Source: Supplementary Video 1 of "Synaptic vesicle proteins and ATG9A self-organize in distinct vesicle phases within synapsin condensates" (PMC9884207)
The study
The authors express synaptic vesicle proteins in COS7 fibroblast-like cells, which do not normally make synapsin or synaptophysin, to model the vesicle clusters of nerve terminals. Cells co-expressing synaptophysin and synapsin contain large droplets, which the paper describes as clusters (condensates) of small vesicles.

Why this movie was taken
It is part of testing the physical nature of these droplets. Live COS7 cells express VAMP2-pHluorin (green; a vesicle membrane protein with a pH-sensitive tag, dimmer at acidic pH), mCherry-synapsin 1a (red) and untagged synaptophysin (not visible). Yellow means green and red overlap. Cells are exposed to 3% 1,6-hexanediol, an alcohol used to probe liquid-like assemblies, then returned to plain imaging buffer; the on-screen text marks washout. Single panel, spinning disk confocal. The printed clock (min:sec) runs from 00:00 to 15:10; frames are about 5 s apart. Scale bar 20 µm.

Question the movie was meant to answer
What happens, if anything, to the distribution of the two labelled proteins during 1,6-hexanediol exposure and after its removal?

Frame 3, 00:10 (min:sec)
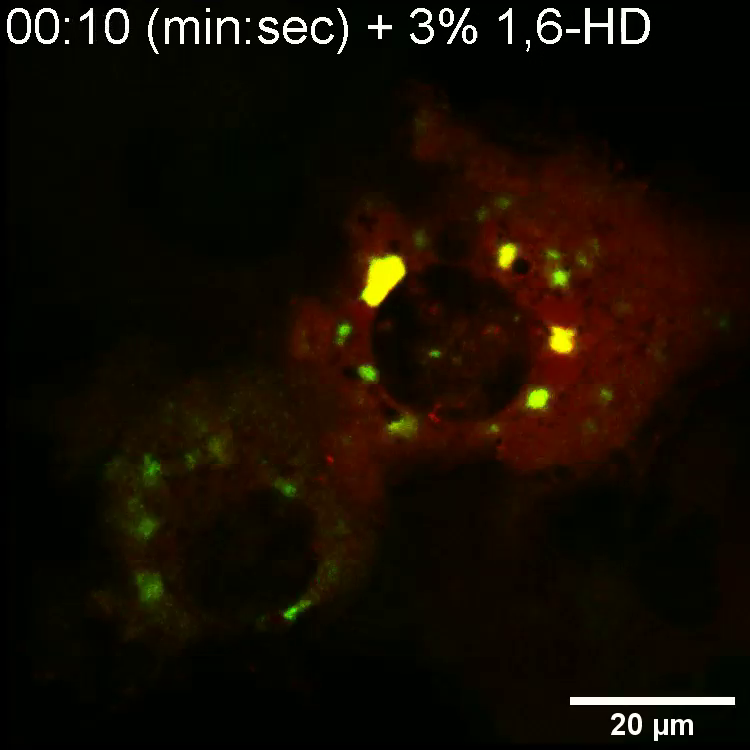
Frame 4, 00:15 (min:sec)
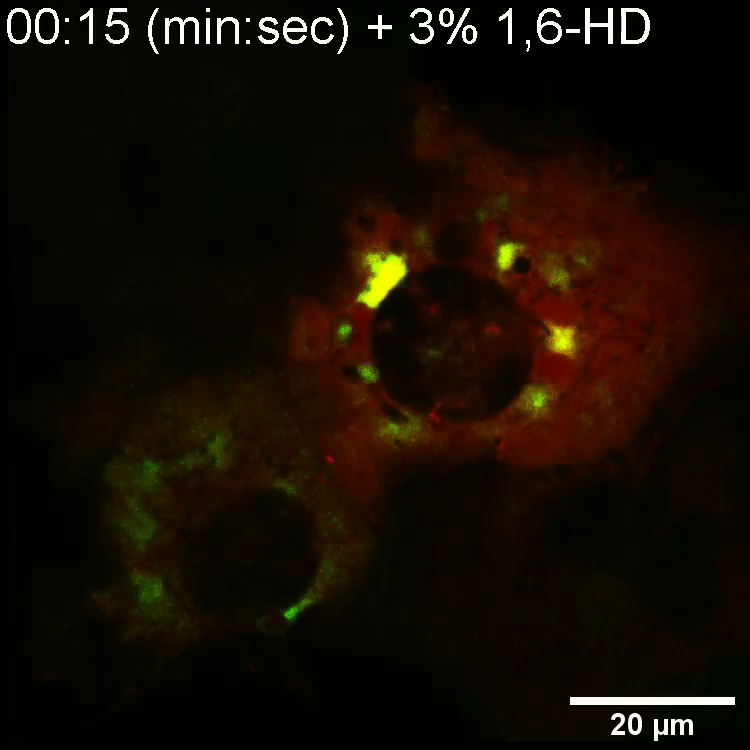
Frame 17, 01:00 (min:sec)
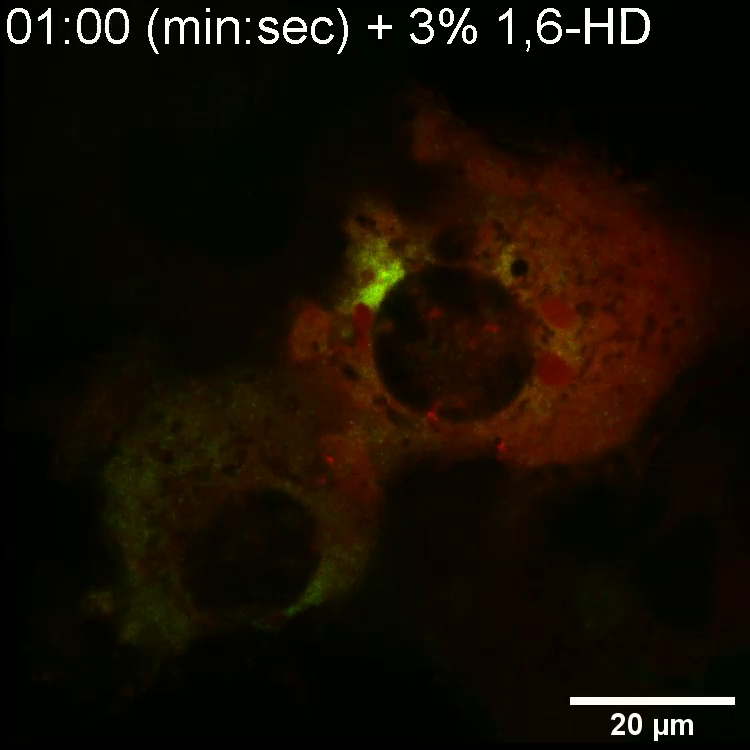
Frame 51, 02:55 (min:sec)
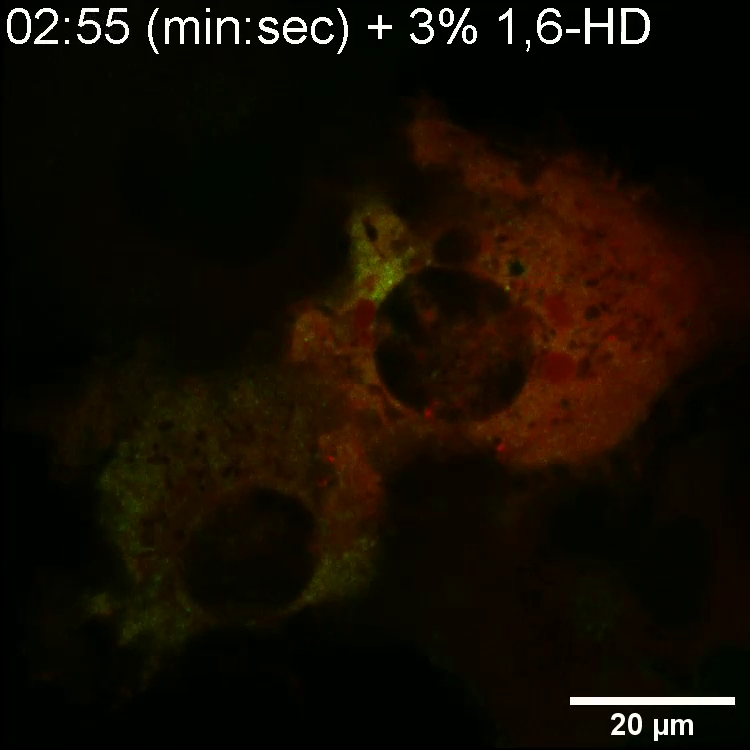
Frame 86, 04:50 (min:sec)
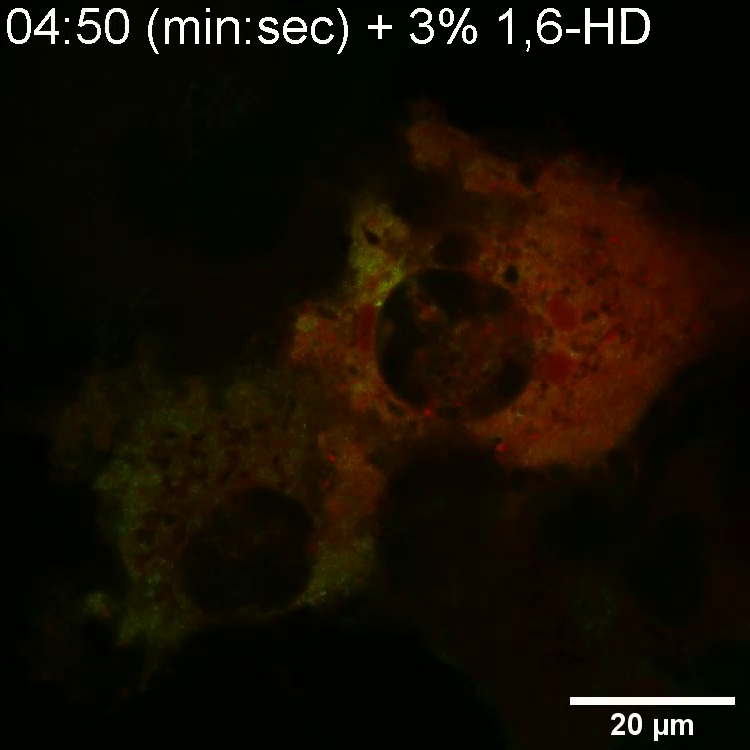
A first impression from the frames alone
Smooth synapsin-containing bodies that vesicles and droplets do not enter. Seen: these micrometre-scale bodies lack VAMP2 throughout, gain synapsin when clusters dissolve, lose some at washout, and remain largely droplet-free while droplets form around them. Inference: they are permeable to soluble synapsin but exclude vesicles, so they might be a dense cytoskeletal or glycogen-like zone, an inclusion, or a synapsin-only phase. Their even texture and lack of dissolution in hexanediol argue against the same kind of condensate as the vesicle droplets. A structure that sorts soluble protein from small vesicles is not explained by the background.

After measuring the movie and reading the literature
Vesicle-free patches by a nucleus admit synapsin
In one cell, three patches 1-4 micrometres wide beside the nucleus stay almost empty of vesicles and droplets for 15 minutes, yet hold synapsin at about the level of the surrounding cytosol, and this level changes within one frame when hexanediol is added or removed.

What could not be tested comes first: there is no inert soluble protein, photobleaching, z-stack, organelle marker or electron micrograph of these bodies, so their composition and the reason vesicles stay out are unknown. The finding rests on three bodies in one of two cells; the one other usable movie shows none.

When hexanediol dissolves the droplets, VAMP2 membranes spread through the cytoplasm but leave three patches beside the upper nucleus empty: two 3-4 µm wide, one about 1 x 2.5 µm. Their green signal lies close to background and below the nucleus. None of 300 matched perinuclear discs was as dark. They were already dark before hexanediol, when at most 1.3% of discs matched them, so they are not made by the treatment, and A and B do not steadily shrink in it.

As droplets re-form, they stay mostly outside. My first test found none inside, but its tracking favoured droplet-free spots. Following each body only by the motion of neighbouring droplets gave 0.045, 0 and 0.022 droplet centres per frame within 1.5 µm, against 0.88 at matched sites. Exclusion is therefore strong but not absolute.

Synapsin is not concentrated in the bodies; its level is that of the cytosol, and they look red because green is missing. It rose in one 5-s frame at hexanediol and fell in one frame at washout, in three of three, so the bodies exchange synapsin or follow its cytosolic level quickly. The gain (1.5 to 1.74-fold) and loss (12-20%) sit at the upper end of what ordinary cytoplasm does: 1-7% of discs gain as much, and 3-25% lose as much. That speaks against reading gain and loss as a special property.

The red level argues against nucleus, nuclear bleb, lipid droplet and vacuole, and survival in hexanediol against a synapsin condensate. I favour a protein-permeable, organelle-excluding domain (70%), without choosing firmly between glycogen-like and aggresome-like content; a membrane stack or a local fold remains possible. The nearest known structure that I opened, the particle-rich cytoplasmic structure, matches in size, soluble content and dislodged organelles, but was not found in fibroblasts.

The paper does not mention such bodies. Fig. 2e shows this cell with faint, unlabelled patches; Figs 1, 3, 4 and Supplementary Fig. 1 show none that I can recognise. The first reader's observation stands, with 'largely' kept; its idea of sorting soluble protein from vesicles is plausible in this one cell and unproven beyond it.

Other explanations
Shares of the remaining 30%.
1. ER whorl or stacked membranes with cytosol between (10%): fits a smooth, vesicle-free body; membrane stacks should dilute synapsin, which is not seen clearly; no ER marker.
2. Thick cytoplasm, fold or local geometry (10%): a plain thick region would raise both colours, and green is below nuclear level; but there is no z-stack, and vesicles above or below the section cannot be excluded.
3. Synapsin-only condensed phase (4%): red is not above cytosol and the bodies survive hexanediol.
4. Nuclear bleb or micronucleus (3%): nucleus red is 29 and the round profile above it is dark; bodies 65-83.
5. Lipid droplet or vacuole (1%): those holes are dark in both colours.
6. Compression or colour subsampling (2%): C is narrow (about 10 px), A and B are 24-36 px; all hold up across many frames.
Within the favoured class, aggresome/mesh (20%): COS7 cells make perinuclear aggresomes, but usually one compact body near the centrosome; here there are three on opposite sides of the nucleus.

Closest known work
PMC4192675 (opened, passages) is nearest: particle-rich cytoplasmic structures. Same: up to 4-5 µm, soluble contents with glycogen and proteasome, organelles and cytoskeleton dislodged outside. Differs: fixed cells with markers, no live permeability test, not found in fibroblasts. Left as new: only the live behaviour, i.e. synapsin level changing in one frame while vesicles and re-forming droplets stay out, in 3 bodies of 1 cell.
PMC1090566 (opened, passages): COS-7 perinuclear aggresomes; same cell type and place; differs in being a single aggregate enriched in the expressed protein.
PMC7801664 (opened, passages): earlier reversible hexanediol dispersal of synaptophysin-synapsin droplets in COS7; no vesicle-excluding body in the passages read; its figures were not seen.
PMC11260120 (opened, no matches on the search words).
PMC12706056 (not opened, abstract): glycogen phase separation rearranges protein and ribosome probes in E. coli. PMC9390997 (not opened, abstract): RNA-protein complexes partly excluded from the actin cortex; size sorting elsewhere in the cell.

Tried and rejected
Synapsin enrichment: rejected. Bodies gaining and losing synapsin in a way unique to them: not supported; B's washout drop is matched by 25% of discs. Absolute droplet exclusion: rejected; with unbiased tracking A and C each have rare droplets within 1.5 µm. First droplet test replaced because its tracking favoured droplet-free spots. Nucleus registration abandoned (area jumped 9.7k-18k px). Nuclear bleb and lipid droplet rejected on red level. Same bodies in the ATG9A movie: none. The void test also flagged two small sites, (619,330) and (431,410), not counted as bodies.

